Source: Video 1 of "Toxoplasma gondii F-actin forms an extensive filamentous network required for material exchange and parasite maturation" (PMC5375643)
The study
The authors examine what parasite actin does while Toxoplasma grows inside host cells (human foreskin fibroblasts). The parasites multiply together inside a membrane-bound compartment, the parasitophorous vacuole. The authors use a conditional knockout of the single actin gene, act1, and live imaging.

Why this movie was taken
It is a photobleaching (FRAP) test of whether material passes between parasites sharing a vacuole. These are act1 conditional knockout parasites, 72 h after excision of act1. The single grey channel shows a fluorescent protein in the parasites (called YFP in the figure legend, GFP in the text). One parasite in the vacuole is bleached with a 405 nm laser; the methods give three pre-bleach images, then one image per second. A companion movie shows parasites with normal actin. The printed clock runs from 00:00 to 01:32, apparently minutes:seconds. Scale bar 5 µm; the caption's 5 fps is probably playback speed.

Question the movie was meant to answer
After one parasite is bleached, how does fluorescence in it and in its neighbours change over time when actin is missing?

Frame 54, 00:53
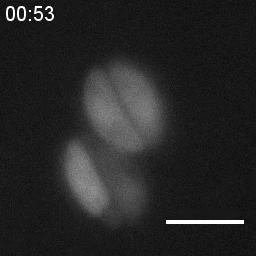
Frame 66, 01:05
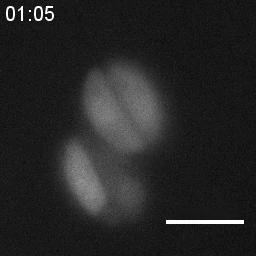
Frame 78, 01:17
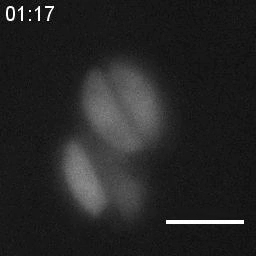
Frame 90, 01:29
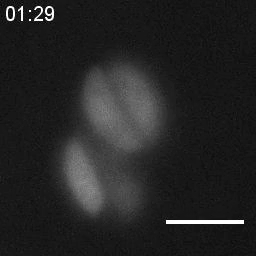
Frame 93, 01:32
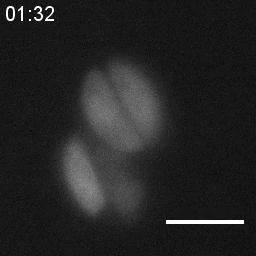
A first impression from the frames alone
A reporter-filled body empties within one second, long after the bleach. Frames: the faint round body is present before the bleach, survives it, is still visible at 01:10 and is absent at 01:13. My earlier notes place the loss at 01:11, and it does not return by 01:32. The parasites beside it keep their outlines and brightness. Established: a soluble protein would leave a micrometre-sized compartment very quickly once its membrane opened, whereas photobleaching would be gradual. Inference: the body probably lysed, or fused with a much larger dim space such as the vacuole lumen. It may be a residual body or shed cytoplasm. A detached, fragile residual body would be a further consequence of actin loss that the bleaching test was not designed to detect. A jump out of the focal plane remains possible.

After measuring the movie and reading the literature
Small parasite-side body loses its fluorescence within a second
In one vacuole of actin-lacking Toxoplasma, one round fluorescent body about 1.3 µm wide beside a parasite's tip kept its glow for 70 seconds and then lost it within one second, most simply because its membrane burst, although the burst itself was not seen and the event has been recorded only once.

This is one event, in one body, in one vacuole. The tests that would prove a burst (membrane marker, z-stack, faster frames) do not exist for this movie, and the released protein could not be measured: the lost light is less than twice the noise of a whole-vacuole sum.

The event itself is real. Beside the tip of the unbleached partner sits a round body about 1.2-1.35 µm across. It was there before the laser pulse and did not dim when its neighbour lost half its signal. It stayed nearly still for about a minute, fading slowly. Between clock 01:10 and 01:11 its signal fell by 13 units, against a normal variation of 0.8, and did not return. The difference map is a clean disc, and no other one-frame loss in the movie is half as strong. The first reader's timing is right.

The field did not jump: parasites moved no more than a tenth of a pixel and stayed as sharp as before. If the body alone had left focus, its light should have spread onto its free side; none did for small and medium blurs, and the test is weak only for very large ones. That side in fact dimmed a little, which I cannot fully explain. If the partner had taken up everything, it should have gained about 1.9 units; it gained 0.09. Its nearest end did brighten slightly, not beyond chance, so a partial transfer of about 15% stays possible. Uptake by the bleached parasite is excluded.

Rupture with loss of soluble content is therefore the likeliest reading, at about 65%. Where the protein went and what triggered the loss, laser light included, are untested. So is the body's identity: a remnant of division, shed cytoplasm and a bleb of the partner's tip would look alike, and its attachment to the partner could not be decided.

A link to actin loss is only a suggestion. There is no second knockout movie. The one wild-type vacuole with a soluble reporter showed no clear event; the search recovered 4 of 5 losses planted there, but one vacuole gives no rate.

The paper does not mention the body; its Figure 2A prints frames on both sides of the event, unmarked. Nearest in print is Frénal 2017, on enlarged residual bodies with actin drugs and disconnected ones in myosin mutants. I found no report of sudden emptying. It does not alter the paper's bleaching result. Next: count such bodies and losses in knockout and control vacuoles under low light.

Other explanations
1. Fusion with or retraction into the partner (about 12%). Full absorption would raise the partner's mean by 1.86 units; it rose 0.09, placebo SD 0.25. Against my reading: the nearest partner end rose by about 1-3 units, ranking 2-11 of 65-68 control times depending on region and window, z=1.9 in the step fit. Its integral is about 590 units, some 15% of the loss, so partial transfer remains possible.

2. Fusion with the bleached parasite (about 2%). Expected about +3.5 units (my division of the loss by its area); measured -0.08, placebo SD 0.26.

3. The body alone left focus (about 15%). Fraction of lost light recovered as a blur on the free side should be 1; fitted -0.48±0.25 at sigma 10 px, -0.46±0.26 at 20, -0.63±0.37 at 30, -0.90±0.55 at 40, -1.72±1.08 at 60 (placebo SDs). Small and medium blurs are excluded; very large ones (many µm in z within a second) only weakly. The consistently negative values show that this region also dimmed slightly, which a simple model does not explain. No body appears elsewhere; matched-filter gains at the partner end overlap the filter's negative ring.

4. Rupture into the vacuole lumen or into host cytosol: not separable, and part of the main reading. Lumen step +0.45, z=2.0, suggestive only.

5. Photobleaching, codec or display artefact (under 5%): contradicted by a one-frame, disc-shaped, lasting loss with no change in other cells.

Light damage is a possible trigger of rupture, not a rival to it; untested.

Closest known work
Nearest: PMC5477499 (Frénal 2017, opened at passages). It says enlarged residual bodies were seen earlier with drugs disrupting actin polymerisation, and that in MyoI and MyoJ knockouts residual bodies form but parasites appear not connected to them. Same: a cytoplasmic remnant cut off from parasites when the actomyosin system is disturbed. Left as new: one such-sized body losing its soluble content within a second in a live act1 knockout vacuole.

PMC5375643 (source, opened): same vacuole, event not mentioned. Its Figure 8A describes sudden collapse of the maternal membrane complex into vesicles, but with a membrane marker, 6 min frames and actin present.

PMC6785269 (CAP knockout, opened at passages): decentralised residual body that still connects parasites; no sudden emptying in the passages read.

PMC6372287 (formins, opened at passages): FRM3 loss impairs exchange; no such event in the passages read.

PMC4134349 (opened at passages): maternal membrane complex recycled from the residual body over tens of minutes to hours.

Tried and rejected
Field focus or stage jump at frame 72. Defocus of the body alone, up to sigma 60 px, weak at the largest. Complete absorption by partner or bleached cell. Whole-vacuole conservation: no power. A released cloud: the gain at 14-28 px in the step map lies mainly on the parasite side, 12-16 px is within placebo, and the free side fell (-1.44±0.65 at 12-16 px, -0.77±0.38 at 16-22 px), partly body edge. Swelling before loss: not seen. Apparent disc gain at the partner end: partly filter artefact. Whether the body moves with the partner: partner shifts were ≤0.6 px, too small to decide attachment. Repeats elsewhere: none clear.

